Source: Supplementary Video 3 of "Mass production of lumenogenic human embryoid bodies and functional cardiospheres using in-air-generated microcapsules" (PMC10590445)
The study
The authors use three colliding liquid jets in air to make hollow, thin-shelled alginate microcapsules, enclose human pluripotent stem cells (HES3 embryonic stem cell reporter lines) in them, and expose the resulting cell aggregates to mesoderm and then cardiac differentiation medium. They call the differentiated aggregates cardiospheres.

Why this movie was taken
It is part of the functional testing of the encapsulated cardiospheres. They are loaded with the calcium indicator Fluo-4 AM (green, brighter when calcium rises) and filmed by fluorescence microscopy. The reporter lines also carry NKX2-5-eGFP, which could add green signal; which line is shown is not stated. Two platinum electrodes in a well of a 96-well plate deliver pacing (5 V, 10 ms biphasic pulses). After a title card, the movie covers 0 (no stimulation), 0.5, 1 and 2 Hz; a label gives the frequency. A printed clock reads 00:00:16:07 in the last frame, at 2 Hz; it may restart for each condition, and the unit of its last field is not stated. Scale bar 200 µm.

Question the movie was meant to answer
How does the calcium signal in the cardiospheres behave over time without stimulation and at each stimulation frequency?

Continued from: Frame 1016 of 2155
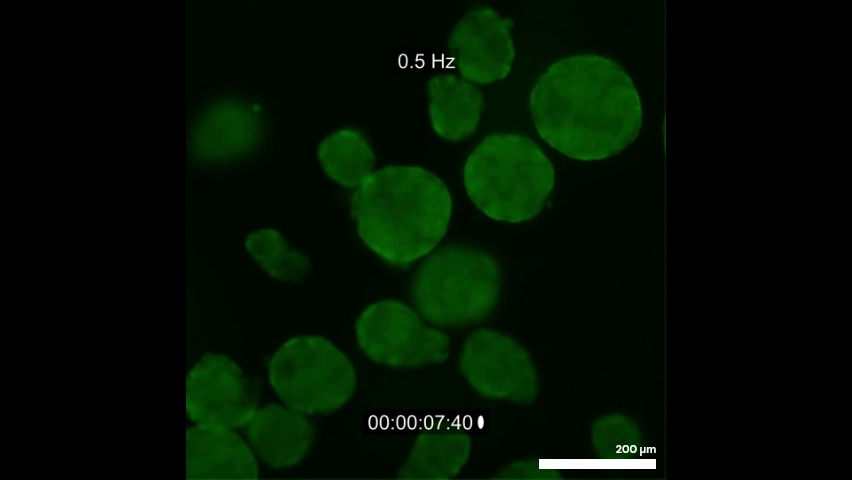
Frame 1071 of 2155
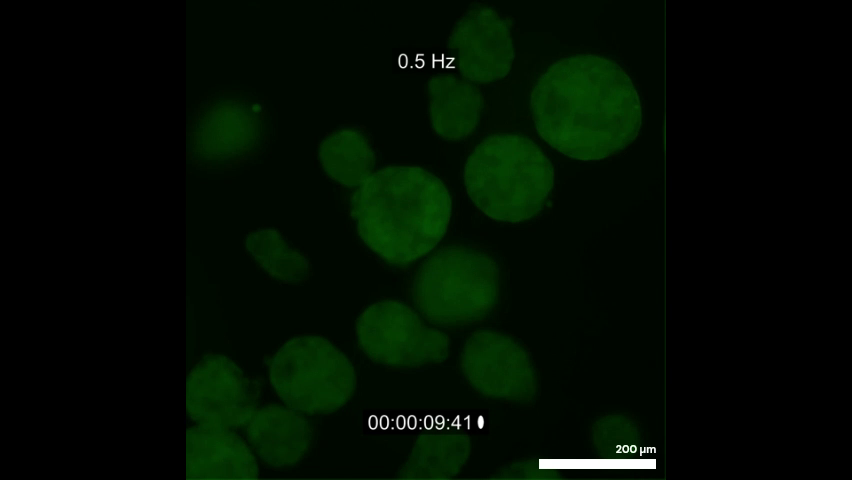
The cardiospheres clear their fourth shared transient and settle into a true diastole. The elongated aggregate and the uppermost sphere's neighbour fade first, while the central sphere and the one beside it peak slightly later. Most of the fall is over by 08:35, and the Fluo-4 signal stays nearly flat from 09:05 to 09:41, as SERCA and the exchanger probably reach balance with calcium leak. The small sphere near the scale bar again peaks late, near 08:04, and the blurred sphere's edge patch outlasts its surroundings.

The uppermost sphere falls from its second, paced transient along with its neighbour and is also back at rest, so two beats close together left no lasting calcium load. This time it does not fire early, which supports a stray pacemaker beat over a fixed response to the pulse.

No shared upstroke has begun by 09:41, but this is not missed capture: the beats have come about 2.15 s apart on this clock, so the next is only just due.

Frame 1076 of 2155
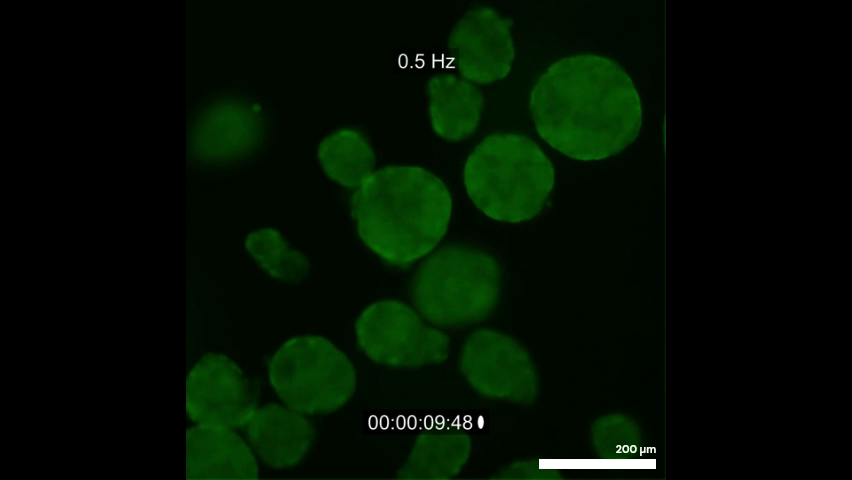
Field pacing recruits the cardiospheres into a fifth shared beat. Between 09:41 and 09:48, Fluo-4 rises steeply in the uppermost sphere, its neighbour, the central and largest spheres and most others. The uppermost sphere fires only once this time, with the group, so its extra beat in the previous cycle was a single event that neither blocked capture nor shifted its later timing.

All five upstrokes are evenly spaced, strong evidence of capture at 0.5 Hz. The spacing is about 2.15 s on the printed clock rather than 2 s; since the clock advances steadily, it probably runs slightly fast against the stimulator.

One lobe of the elongated aggregate again brightens far more than the other, so its responsive cells are probably unevenly distributed. The small sphere near the scale bar is already rising, though its peak is not yet visible. Outlines hardly move, so strong contraction is not evident.

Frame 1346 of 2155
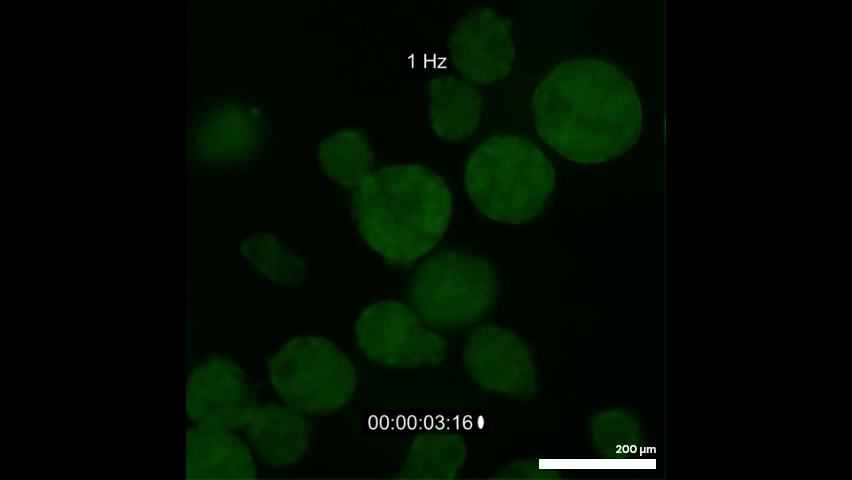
The cardiospheres follow 0.5 Hz to the end of its series, adding a sixth and a seventh shared transient, then follow 1 Hz pulse for pulse. The fifth transient has cleared by 11:27. At 13:06 the blurred sphere's edge patch again outlasts its surroundings. In the seventh transient, at 14:36, the elongated aggregate is already fading while the small sphere near the scale bar is bright.

At 1 Hz three shared transients occur in this stretch, about 1.1 s apart on the clock, in every sphere including the uppermost sphere's neighbour. Each is only about half as tall as at 0.5 Hz, already from the first one, so bleaching during the run cannot be the cause. The half-height duration of a 0.5 Hz transient is about 0.4 s in most spheres, with a longer tail, so faster pacing probably cuts into the time SERCA has to refill stores and L-type channels have to recover, and each beat releases less. Stem-cell-derived cardiomyocytes have been reported to weaken with rate in this way (PMC7511828). By 03:16 the quick responders are dim, while the central and largest spheres and the small sphere near the scale bar have not quite finished falling when the next beat comes.

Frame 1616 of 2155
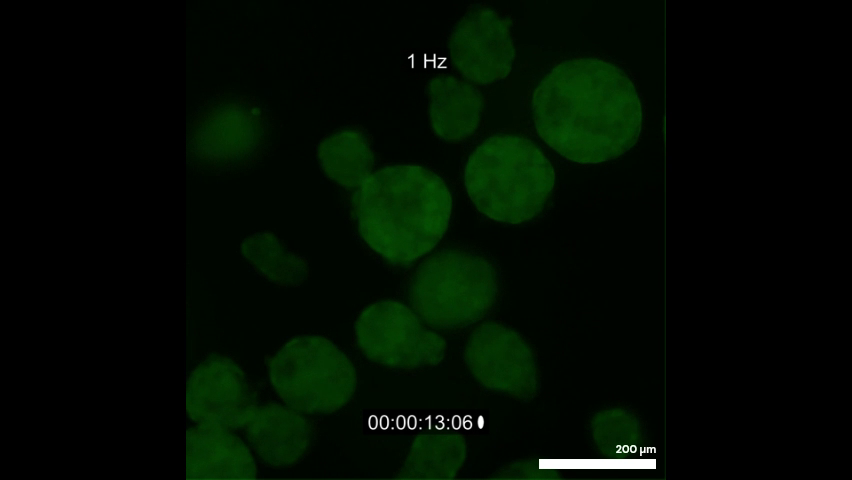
The cardiospheres keep following 1 Hz pacing pulse for pulse, with nine shared transients in this stretch, about 1.1 s apart on the clock, and none dropped in any sphere. Fluo-4 is high in nearly all of them at 05:02 and on the way up at 08:11, but low at 06:32 and 09:40. Spheres that were silent without stimulation follow as faithfully as those with a pacemaker of their own, so the field, not the intrinsic rhythm, now sets the rate.

The quick responders, one lobe of the elongated aggregate and the uppermost sphere's neighbour, rise and fall first. The small sphere near the scale bar is dim at 08:11, early in a beat, and in each cycle peaks a little after the others, as at 0.5 Hz.

Beats stay nearly equal in height, with no alternation of strong and weak ones, and the low level between them does not climb. SERCA and the exchanger are therefore probably keeping pace in a new steady state, with less calcium moved per beat than at 0.5 Hz.

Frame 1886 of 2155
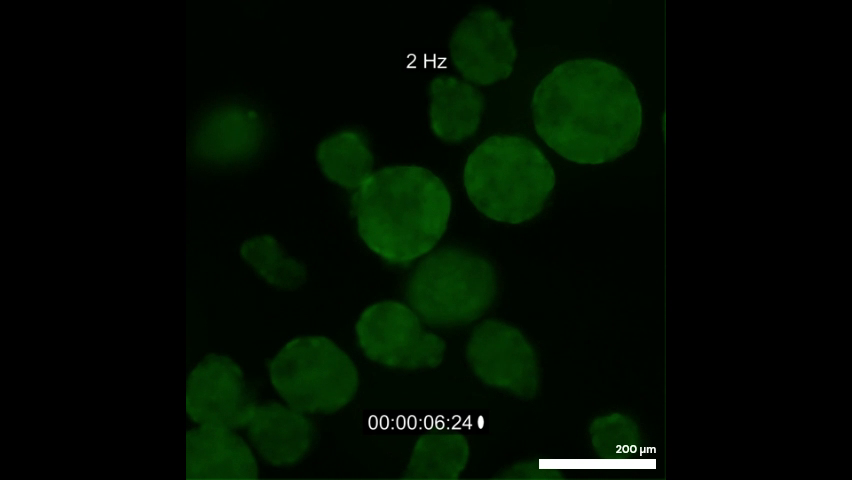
The cardiospheres finish the 1 Hz run with three more shared beats and then follow 2 Hz pacing pulse for pulse, with smaller transients. After the clock restarts, Fluo-4 rises and falls together in every sphere twelve times by 06:24, about 0.54 s apart on the clock, in the silent-until-paced spheres as well as the spontaneous ones. Each rise is about half that at 1 Hz and a quarter of that at 0.5 Hz; the elongated aggregate keeps the most, about two fifths.

The low point between beats now lies above that at 1 Hz, most clearly in the small sphere near the scale bar, whose transients last longest. The cycle is barely longer than the half-height duration of a transient seen at 0.5 Hz, so the next pulse probably arrives before SERCA and the exchanger finish: calcium stays partly raised, and less is released because stores and L-type channels have had less time to recover. The change is present from the first beats of the recording, so dye loss during this run does not explain it.

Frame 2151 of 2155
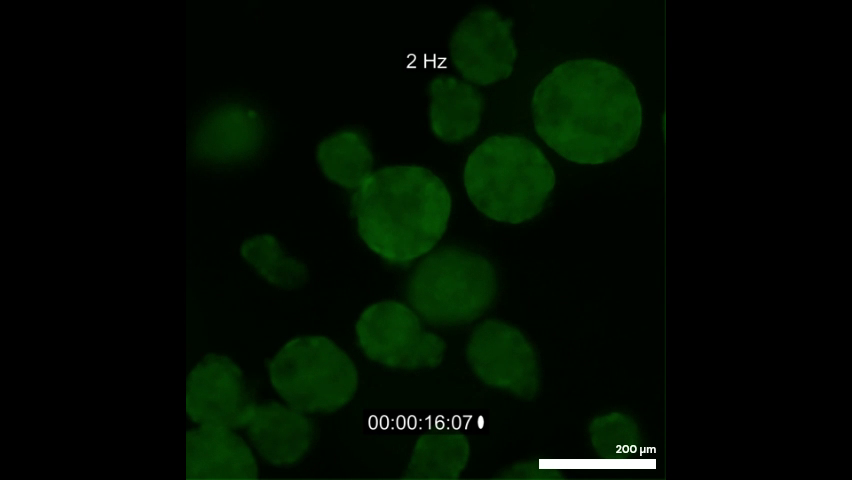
The cardiospheres go on following 2 Hz pacing to the end of the recording, with seventeen more small, shared Fluo-4 transients in this stretch and no dropped beat in any sphere. The quick lobe of the elongated aggregate, the central and largest spheres and the small sphere near the scale bar all keep the 0.54 s rhythm.

Successive beats are equal, without the strong-weak alternation expected if every second pulse met cells still refractory. Electrical recovery is therefore fast enough for 2 Hz, as the uppermost sphere's two beats about 0.4 s apart during slow pacing already suggested. What shrinks is the calcium moved per beat, probably because stores refill and L-type channels recover incompletely. Both the peaks and the raised low points sink only slightly over the run, which fits mild dye bleaching and argues against calcium overload.

Overall, the spheres are captured one-to-one at 0.5, 1 and 2 Hz, with transients that become smaller as the rate rises.

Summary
Cardiospheres behave as separate excitable units that a field pulse can bring into step. In cardiomyocytes generally, depolarisation opens L-type channels, entering calcium triggers store release, and SERCA and the sodium-calcium exchanger restore rest. Fluo-4 shows the calcium cycle here; these molecular steps are inferred.

Without stimulation, six of seventeen spheres fire, out of step: the elongated aggregate and the uppermost sphere seven times each in 16 s, the central sphere four times (near 0.6, 4.2, 12.3 and 14.9 s), and three small ones once or so. The rest stay flat.

With pacing, every sphere fires with every pulse, including the silent ones: seven shared transients at 0.5 Hz, fifteen at 1 Hz and twenty-nine at 2 Hz. At 0.5 Hz calcium returns to rest before each beat. At 1 Hz the transients are about half as tall, at 2 Hz about a quarter, and at 2 Hz the low points between beats lie above those at 1 Hz. Near 07:20 in the 0.5 Hz run the uppermost sphere adds a beat of its own and still answers the pulse 0.4 s later. Strong contraction is never evident.

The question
The movie answers it. Unstimulated spheres show asynchronous, irregular transients in a minority (frames 353–797); the elongated aggregate beats every 2.5 s on average, the uppermost every 1.6–3.7 s. Under pacing the shared transients come about 2.17, 1.09 and 0.54 s apart on the printed clock (frames 829–1249, 1269–1701, 1713–2153). These are in the exact ratio 4:2:1 but 8% longer than nominal, so the clock probably runs slightly fast. No sphere drops a beat, and no strong-weak alternation appears. The loss of height with rate is present from the first filmed beats of each run, so bleaching within a run does not explain it. Small changes of focus and image level between runs could affect exact heights. Fluo-4 brightness is not calibrated calcium, and the response probably includes some direct effect of the pulse that cannot be separated here.

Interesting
1. Faster pacing shrinks the transient but not the capture. Height falls to a half and then a quarter in most spheres, while the elongated aggregate keeps about two fifths at 2 Hz. Incomplete store refilling and L-type recovery could explain this, as could slower calcium clearance than the cycle allows; stem-cell-derived cardiomyocytes often weaken with rate (PMC7511828). Confident of the fall, unsure of mechanism. Test with caffeine-released store content at each rate, SERCA inhibition and a ratiometric dye.

2. Touching spheres need not be coupled, and spheres differ reproducibly. The uppermost sphere fires while its adjoining neighbour stays dim, before and during pacing (frames 365–797, 1005–1013). The small sphere near the scale bar starts with the others but its transient is about 0.6 s wide at half height, against about 0.4 s in most. Intervening alginate or missing gap junctions could explain the first; weaker clearance or a longer action potential the second. Confident of both observations. Test with connexin-43 staining, dye transfer, and voltage imaging.

3. Stray beats bracket the refractory period. The uppermost sphere fires about 0.4 s before the fourth 0.5 Hz pulse and is captured again, with a second transient on top of the first (frames 1001–1021). The elongated aggregate leads the second pulse by about 0.15 s and shows no second rise (frames 889–901), perhaps because it was refractory. Confident of the first event, moderately of the second, each seen once. Test by delivering pulses at set delays after spontaneous beats.

